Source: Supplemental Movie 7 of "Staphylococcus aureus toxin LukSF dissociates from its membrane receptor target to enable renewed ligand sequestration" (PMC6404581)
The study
The authors use single-molecule fluorescence microscopy to follow the two components of Panton-Valentine leukocidin, LukS and LukF, and their receptor, the human C5a receptor (hC5aR), in the membrane of human embryonic kidney (HEK 293T) cells expressing hC5aR-mGFP.

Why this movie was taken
It is part of the tracking of toxin in live cells. Cells were incubated with unlabelled LukS mutant (mS), washed, given LukF mutant labelled with Alexa Fluor 647 (mF*), washed again and imaged by TIRF, which lights only the membrane near the coverslip. Red is mF*; the receptor channel is not shown. The single panel is a zoomed view under continuous 647 nm laser light, in which the dye can photobleach. Playback is sped up. The printed clock runs from 0.000 to 9.372, presumably seconds. Scale bar 2 µm.

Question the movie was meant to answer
How mobile are the individual labelled toxin foci in the cell membrane?

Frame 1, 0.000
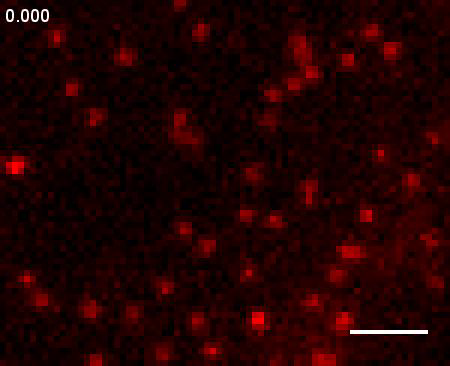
Panton-Valentine leukocidin is assembling, or already assembled, on the basal membrane of HEK cells that display the human C5a receptor. In other work, LukS docks on this G-protein-coupled receptor and recruits LukF, and alternating subunits, four of each, form a ring whose β-barrel can pierce the bilayer. On neutrophils, the natural targets, the pore leads to lysis. Here unlabelled LukS was bound first and labelled LukF added afterwards, so if the file order is right, each focus reports LukF that was probably captured by LukS at the membrane; washing should have removed most free toxin.

At the start of illumination, about 40 separate foci lie across some 11 by 9 µm of membrane, so the toxin sits in scattered assemblies rather than one continuous patch. Most foci are near the diffraction limit, and their size therefore says little about the complex. A few are clearly brighter, perhaps holding more labelled LukF, though depth in the TIRF field also affects brightness. Elongated foci may be close neighbours or complexes moving during the exposure.

One frame cannot show mobility, nor whether LukF complexes remain on receptor, float free in the lipid, or stick to glass. Tracking will test how they move, until bleaching ends each track.

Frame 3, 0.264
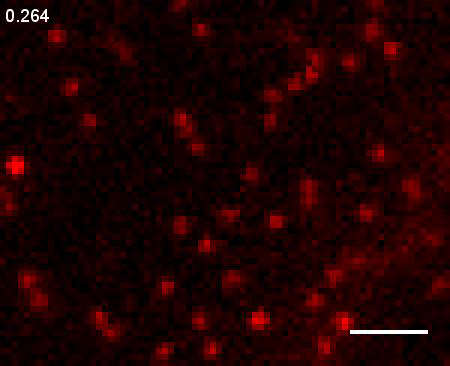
The toxin complexes differ sharply in mobility: some wander laterally while others barely move. Two foci near the centre of the field each travel roughly 0.4 µm in 0.26 s (if the clock is in seconds), in small steps over both intervals. If their motion is random, that is of order 0.1–0.2 µm²/s for these conspicuous movers, slow enough for a membrane-bound protein and far too slow for free LukF. The two brightest foci and many dimmer ones stay within about a pixel, so brightness alone does not predict who moves.

The immobile complexes may be corralled by the cortical cytoskeleton, held in receptor clusters or stuck to the glass; these frames cannot separate those options. One elongated patch resolves into separate foci, supporting close neighbours there. Two others approach to about 0.5 µm, which need not mean binding. A few foci dim or vanish, probably through bleaching, blinking, or movement out of focus or view, so loss does not show toxin release.

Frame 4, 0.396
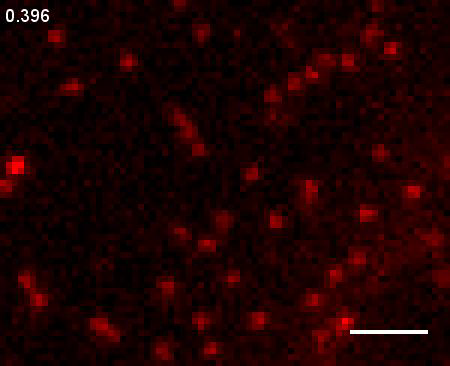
The toxin complexes keep the same split in mobility, and some of the mobile ones move unevenly. One faint, smeared LukF signal becomes a compact focus about 0.3 µm away, as expected if a single complex moved during the earlier exposure and then slowed, though a dim neighbour or a change in focus could also explain it. At the edge of view another smeared focus becomes compact about 0.5 µm away and now lies about 0.5 µm from the brightest complex. If it is one complex, that step is longer than those of the earlier movers; a second complex entering from outside the view would look the same. Most neighbours, including the brightest focus, stay within about a pixel.

One isolated focus vanishes without a clear nearby successor, which fits bleaching or blinking of very few dyes but could also be detachment. One of the two brightest foci dims by about 40% without moving, down to the level of a typical focus, as if one of two labelled units went dark; a small tilt or lift of the membrane in the TIRF field would look similar.

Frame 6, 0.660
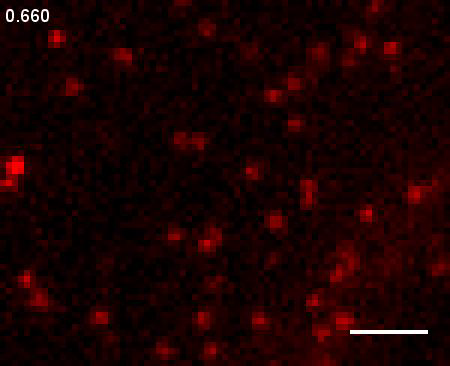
The toxin complexes keep diffusing locally within the membrane, and at least one moves in an uneven way. Near the centre of the field, a diffuse LukF focus steps about 0.4 µm toward a nearly stationary neighbour in the first 0.13 s, then stays beside it for the second. They remain about 0.35 µm apart, far more than the roughly 10 nm width of a pore, so this could be chance crowding or shared confinement and is not evidence of subunits joining. One fast step followed by one short pause also fits ordinary random motion.

Another complex drifts about 0.3 µm over the whole interval, roughly 0.1 µm²/s if random and in line with the earlier movers, while the brightest focus stays put.

At least four foci disappear without a clear successor, two of them dimming first. Bleaching or blinking of few dyes probably explains most losses, but detachment or an untracked jump remains possible.

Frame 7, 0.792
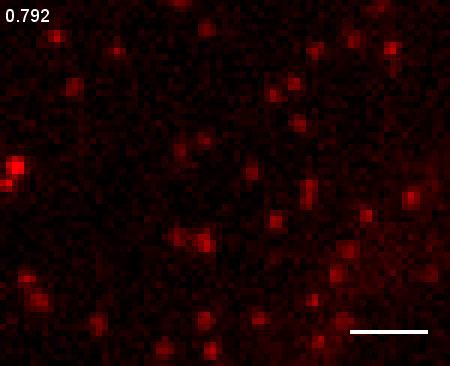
The toxin complexes keep moving independently of one another: some neighbours part while one pair comes together. Two LukF foci left of centre separate from about 0.4 to 0.65 µm, and two in the lower right go from about 0.65 to 0.8 µm apart. Below centre, the mobile complex that had stopped beside a stationary neighbour now closes in until the two form a single brighter focus, with the neighbour's site peaking about 1.5 times higher than before. They are then within the optical resolution, roughly 0.3 µm, which is still far wider than a pore, so this may be a chance overlap and does not show subunits joining.

A few other foci shift by 0.2–0.3 µm in different directions, roughly 0.1 µm²/s if random, matching the earlier movers. The brightest focus and several compact ones barely move, so cell or stage drift cannot explain the steps. One elongated signal right of centre keeps its shape and place, which fits two nearly immobile neighbours better than motion blur.

Two faint foci below the centre fade to background, probably by bleaching, blinking or leaving focus. Nothing here distinguishes receptor-bound complexes from finished pores.

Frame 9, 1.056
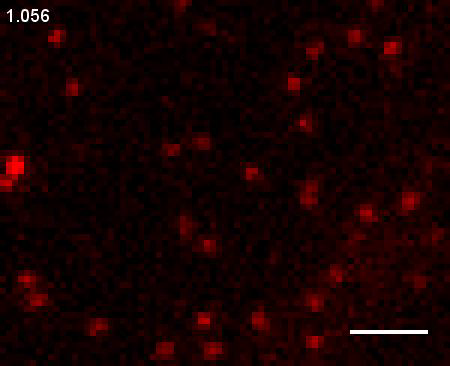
The toxin complexes keep their slow, local motion while the number of visible LukF foci drops from about 36 to 30. A dim focus left of the centre moves about 0.25 µm away from its former neighbour, roughly 0.06 µm²/s if random. The brightest focus and most compact ones stay within about a pixel.

The overlap below centre ends within 0.13 s: the extra signal brought by the mobile complex disappears, and the stationary complex remains at the same site with the brightness it had before the encounter. The mover probably bleached or blinked there, or left in a step too fast to follow. Either way, the dimming is the loss of a second complex and not a partial loss from one assembly, and no lasting merger follows.

Three compact foci, including one near the centre, also disappear within 0.13 s without a visible successor, as expected if each carries one or very few active dyes. One had a close neighbour, which neither shifts nor clearly brightens, so a merger into a larger assembly is unlikely there too.

Bleaching or blinking probably explains the losses, but detachment is not ruled out.

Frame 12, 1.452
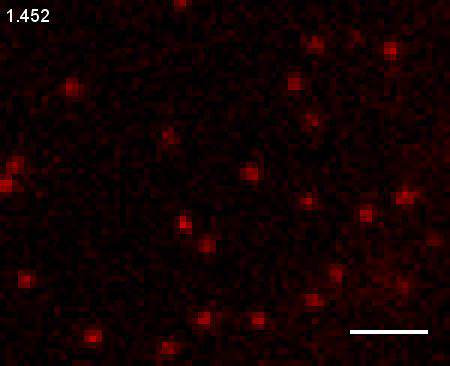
The membrane-bound toxin is losing visible LukF faster than it is moving: countable foci fall from about 30 to 25. The brightest complex stays at the display's upper limit until 1.320, then drops abruptly to a dim focus at the same site; because its signal is clipped, smaller earlier losses could be hidden. A neighbour only about 0.5 µm away, at the edge of view, keeps its brightness, which argues against the local membrane lifting out of the TIRF field. That neighbour has held its place since about 0.396, so if it is the complex that came in from farther along the edge, it was caught beside the brightest one without joining it. The brightest site probably held several labelled LukF, in one ring or in unresolved complexes. Losing so much at once is more than one dye bleaching would usually cause; joint blinking or departure of part of a cluster could explain it.

Right of centre, the elongated signal loses its upper part and leaves a compact, stationary focus, supporting two neighbours. Left of centre, one complex stays put, then moves about 0.3 µm in the last 0.13 s, roughly 0.17 µm²/s if random. In the lower left, a focus spreads and dims before vanishing, so movement or detachment may add to bleaching there.

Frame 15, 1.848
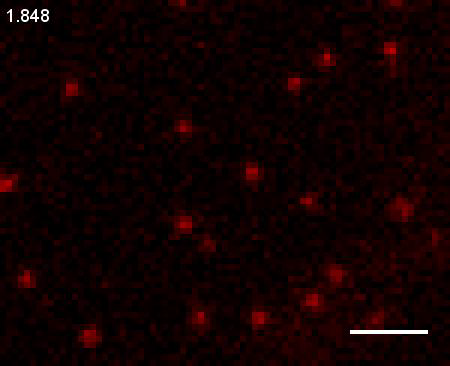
The membrane-bound toxin continues to show both mobile and nearly immobile LukF complexes, and the clearest mover now strengthens the earlier idea of motion blur. Toward the upper right, one complex holds still until 1.584, smears at 1.716, then reappears compact about 0.5 µm away, roughly 0.25 µm²/s if random. A complex above and left of centre likewise stretches along its path while travelling about 0.45 µm over the whole interval, nearer 0.13 µm²/s. Neighbours within 1 µm of the first mover stay put, so the membrane patch is not shifting as a whole. Pause and step together still fit ordinary diffusion.

At least four complexes vanish without a clear successor. The dim remnant of the brightest complex is gone by 1.584 while its close neighbour stays, so nearly all of that signal went within about 0.26 s. Independent bleaching of several dyes would usually be slower, which leaves joint blinking or departure of the whole complex possible. Another complex, below the upper-right mover, stays compact until the last frame before it disappears, as expected for bleaching or blinking of a few dyes. A focus briefly sharpens at the lower right, but whether it is a fast mover, a dye switching back on or newly arrived toxin is unclear.

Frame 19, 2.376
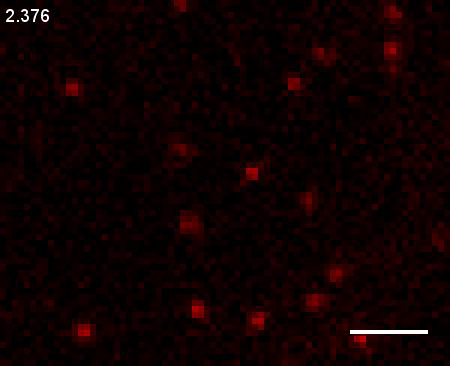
Mobile toxin complexes keep wandering across the membrane while several others stay put, and the visible LukF foci fall from about 21 to 17. The complex above and left of centre barely moves until 2.112, then travels in longer, smeared steps to end about 0.6 µm away (near 0.15 µm²/s if random). Near the lower edge, a faint LukF signal drifts about 0.7 µm in successive steps and becomes compact, near 0.2 µm²/s. If it is one complex, it is a membrane-associated mover rather than free toxin passing through. At the upper edge another complex drifts about 0.25 µm into view, probably from adjacent membrane. The central focus, two in the upper part and a lower-right pair stay within about a pixel, so their confinement or anchoring persists.

The losses differ. A lower-left focus is compact at 2.112 and gone at 2.244, which fits bleaching or blinking. One at the right sharpens, spreads, then vanishes, so a fast move, defocus or detachment could contribute. The left-edge focus beside the brightest complex's former site has held still for about 1.8 s, dims in place at 2.244 and is gone at 2.376, so a dye bleaching partway through an exposure is more likely than a move out of view.

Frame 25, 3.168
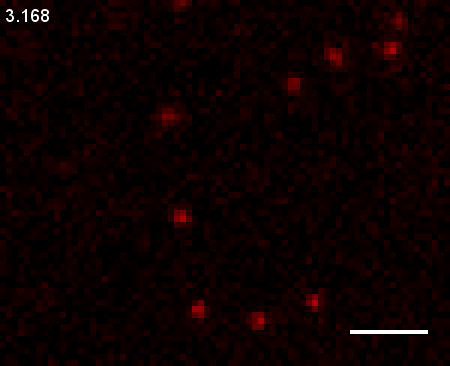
The toxin complexes remain membrane-bound and keep their two behaviours, and one complex appears to alternate between moving and holding still. Just left of centre, a diffuse LukF focus shifts about 0.2 µm by 2.508, becomes compact, then stays within about a pixel for 0.66 s. The same complex wandered until about 1.056 and had already held still for some 0.7 s up to 1.848 before moving on. Its own earlier rate, about 0.04 µm²/s if random, would have carried it roughly 0.3 µm during the present hold, so repeated transient trapping is likely; what holds it is unknown. Above it, the earlier mover travels about 0.9 µm in small, uneven steps, near 0.25 µm²/s if random.

Visible foci fall from about 17 to 10, with five lost after 2.904. The central complex stays put, dims at 3.036 and is gone at 3.168, as expected if a dye bleached partway through an exposure. The lower-left complex instead drifts about 0.6 µm before fading, so detachment or defocus remains possible there. Survivors keep their brightness, which argues against a general focus change.

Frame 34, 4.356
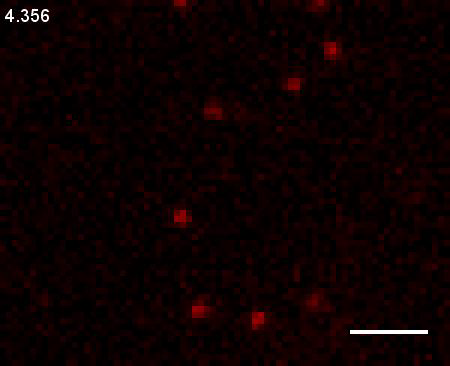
The surviving toxin complexes make the two behaviours clearer: six of the nine visible LukF foci stay within about a pixel for 1.2 s, while others keep roaming. The complex just left of centre has now held still for about 1.85 s. At its own earlier rate of about 0.04 µm²/s it should have wandered roughly 0.5 µm, which strengthens the case for trapping, though what holds it is still unknown. In other cells, a membrane protein, CD93, is held in short-lived cages for hundreds of milliseconds up to a few seconds (PMC5057110).

The mover above it travels about 1.2 µm in uneven, sometimes smeared steps, near 0.3 µm²/s if random. Toward the upper right, another complex pauses, moves about 0.7 µm away by 3.960 and comes nearly back, so a small net displacement need not mean anchoring. Its neighbour 1 µm away stays put.

Two foci at the upper right vanish by 3.564, probably through bleaching, blinking or detachment. A focus appears at the upper edge at 3.564 and then shifts locally, so it probably diffused in from adjacent membrane, although a dye switching back on is possible.

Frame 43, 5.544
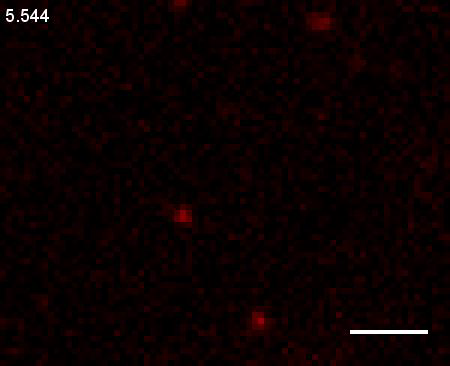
The toxin complexes keep both behaviours while visible LukF falls from nine foci to four clear ones. The complex just left of centre has now held still for about 3 s, against an expected 0.7 µm of wandering at its own earlier rate of 0.04 µm²/s, so trapping or anchoring looks more likely. A lower one also stays put.

Near the upper edge, a complex moves about 0.5 µm inward with sideways steps, supporting earlier entry by diffusion. The upper-right mover travels about 0.7 µm by 5.280, roughly 0.15 µm²/s if random. The former long-range mover instead swings about 0.4 µm and returns, showing how one complex's displacement varies.

That returning complex, the upper-right mover and its stationary neighbour are all still bright at 5.412, yet by 5.544 two are gone and the mover leaves at most a faint trace. Bleaching or blinking can take both mobile and anchored complexes, but losing three neighbours in one 0.13 s step is unusual if each goes dark independently, so a brief local lift of the membrane remains a real alternative. Around 5.016 a faint, diffuse signal flickers close to where the central complex went dark at 3.036, perhaps a dye briefly recovering or another complex passing.

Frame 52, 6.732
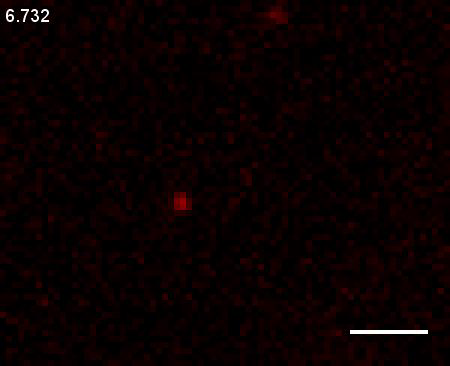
The long-held toxin complex just left of centre moves again, so its site was a temporary trap and not a rigid anchor. It shifts about 0.35 µm upward, mostly between 5.940 and 6.336, then stays within about a pixel. While moving, its rate is about 0.04 µm²/s if random, the same as before its first pause, so it may simply have been released to its own slow diffusion; a membrane or cytoskeletal site that itself creeps would look similar. The lower complex stays within a pixel until 6.072 while this shift begins, so stage drift is unlikely, and permanent attachment to glass now looks unlikely for this complex.

The upper mover skirts the edge of view, then ends about 1.1 µm away, near 0.27 µm²/s if random and if it is the same complex throughout.

Visible LukF falls from four foci to two. The lower complex keeps its level to 6.072 and is dark at 6.204 without first moving, probably through bleaching or blinking of its last dye. The one at the top edge vanishes by 5.676 after holding its place since the start, so bleaching or blinking is more likely than a move out of view.

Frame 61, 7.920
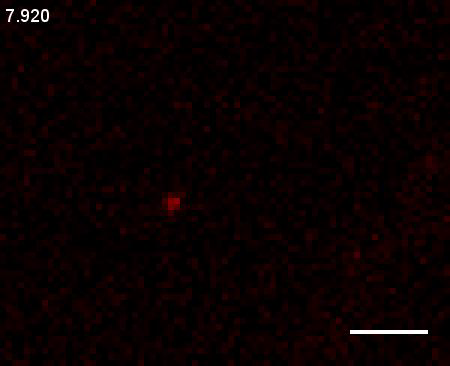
The last trackable toxin complex, just left of centre, pauses and then moves slowly within the membrane again, which further weakens fixed anchoring. It shifts about 0.35 µm sideways by 7.392, mostly after 7.128, then drifts partly back, ending about 0.23 µm from its start. Its rate over this stretch, about 0.02 µm²/s if random, is well below that of the conspicuous movers. Together with its earlier holds and release, this fits repeated loose trapping, though a complex that simply diffuses slowly would look similar here. No stationary neighbour remains to rule out drift.

The upper complex travels about 0.6 µm along the edge of view by 7.128, near 0.2 µm²/s if random, and is gone at 7.392. It may have left view or bleached.

The survivor dims at 7.656 but is brighter again by 7.920, as expected for dye blinking or a brief change in TIRF depth. A single dim frame therefore need not mean bleaching or lost LukF.

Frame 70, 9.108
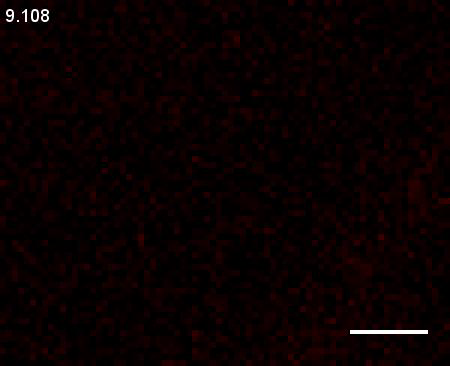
The toxin complexes have probably not left the membrane; their labelled LukF has simply gone dark. The last complex, bright at 7.920, is dim at 8.052 and gone by 8.184 with no successor nearby. It stays dark to 9.108, unlike its brief dimming at 7.656, so bleaching or a long dark state is likely, although detachment remains possible for this one complex.

Across the movie, visible foci fall from about 40 to 10 by 3.168, four by 5.544 and none now, roughly halving every 1.6 s. Steady bleaching of one or a few dyes per focus would produce that decay. Detachment this fast would have emptied the membrane during washing and before imaging, which weakens it as the main cause of the losses I left open earlier.

No compact new focus appears, so little labelled toxin is arriving by binding or diffusion. A faint, spread-out glow on the right flickers until about 8.7 at roughly a third of a focus's brightness; it could be membrane out of focus or cell background, and it cannot be tracked. Mobility can no longer be followed; the tracks leave slow movers, mostly 0.03–0.16 µm²/s when averaged along each track, alongside confined complexes.

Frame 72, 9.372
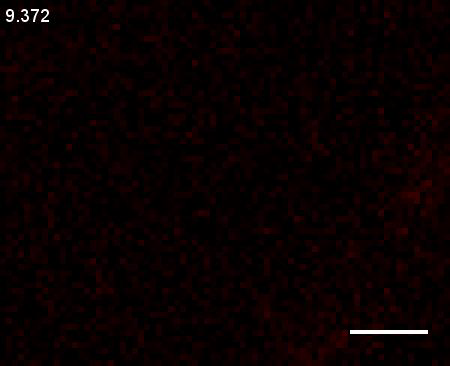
The membrane shows no visible change: labelled LukF stays dark, with no focus that persists or moves from one frame to the next. The last complex has now been dark for about 1.2 s, much longer than its dimming at 7.656, so bleaching is more likely than a blink, though a long dark state or detachment cannot be excluded.

At 0.2 µm²/s, complexes just outside the view could have wandered about 1 µm inward in that time. None appears, so the adjacent membrane has probably bleached too, as expected if the laser lights more than this zoomed area. Few new LukF molecules seem to be binding from solution, consistent with the washes.

The toxin itself is probably still there, unseen. The movie therefore leaves a mixed picture of slow, membrane-bound movers and confined complexes, but cannot say which are receptor-bound, free of receptor or assembled into pores.

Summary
Panton-Valentine leukocidin acts at the host membrane. In other work, LukS docks on hC5aR and recruits LukF, and four of each build a pore. If the file order is right, each focus here is labelled LukF, probably captured by LukS on the HEK cell. About 40 scattered complexes are visible at 0.000. From the first intervals some wander while others hold their place. Movement and confinement are not fixed: one complex wanders until about 1.056, holds for about 0.7 s, moves on, holds for roughly 3 s from 2.508, then moves again after 5.676 at its original slow rate. Close neighbours drift apart again, and one pair overlaps completely at 0.792 but is single again by 0.924, with the stationary partner unchanged, so no lasting joining is seen. Meanwhile visible LukF halves about every 1.6 s, to about 10 foci by 3.168, four by 5.544 and none by 8.184. Mobile and stationary complexes both vanish, mostly without moving first, so bleaching probably dominates, although detachment of some is not excluded. The toxin probably remains, unseen.

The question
The movie answers this partly. LukF complexes show mixed mobility. Of 32 foci followed for at least about 1 s, 19 stay confined, 10 move at 0.03–0.16 µm²/s averaged along the track, and three lie between. The higher rates in the notes, up to 0.3 µm²/s, come from single conspicuous displacements and overstate typical mobility. Movers are clearest at 0.000–0.264, 1.584–1.848 and 3.168–4.356; confinement is clearest in the lower complex, which keeps one site from 0.000 to 6.072. Neighbours behaving differently rule out drift as the main cause. The 19 of 32 is only a rough guide, because fast or edge complexes are harder to follow and bleaching cuts tracks short. In the companion movie, measured the same way, 22 of 40 foci move, at up to about 0.24 µm²/s; if that is LukS without LukF, it hints that LukF-bearing complexes are less mobile, but one field of each cannot show it. Receptor attachment and pore state cannot be read.

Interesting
First, the complex left of centre is held more than once and released between holds. This fits transient trapping, as seen for another membrane protein over hundreds of milliseconds to a few seconds (PMC5057110); a second complex may have been caught beside the brightest one from 0.396 to 2.244. I am fairly confident of the holds, not their cause. Longer tracks with a more stable dye, actin disruption or cholesterol depletion, and hC5aR-mGFP imaged simultaneously would test it.

Second, most foci keep a steady level and go dark in about one step, as expected for one active dye, although a finished ring holds four LukF. Labelling may be partial, or many complexes incomplete. The lower bright complex halves by 0.396 and loses the rest after 6.072, as if it held two labelled units. The brightest, clipped by the display, goes dark within 0.26 s after 1.320, which suits departure or joint blinking as well as bleaching. Confidence is moderate. Step counting on unclipped data with known labelling would test this.

Third, three complexes near one another vanish together between 5.412 and 5.544, while others stay. Chance bleaching is possible, but a local lift of the membrane could do the same. Confidence is low. Imaging the receptor at the same time would show whether the membrane itself left the TIRF field.

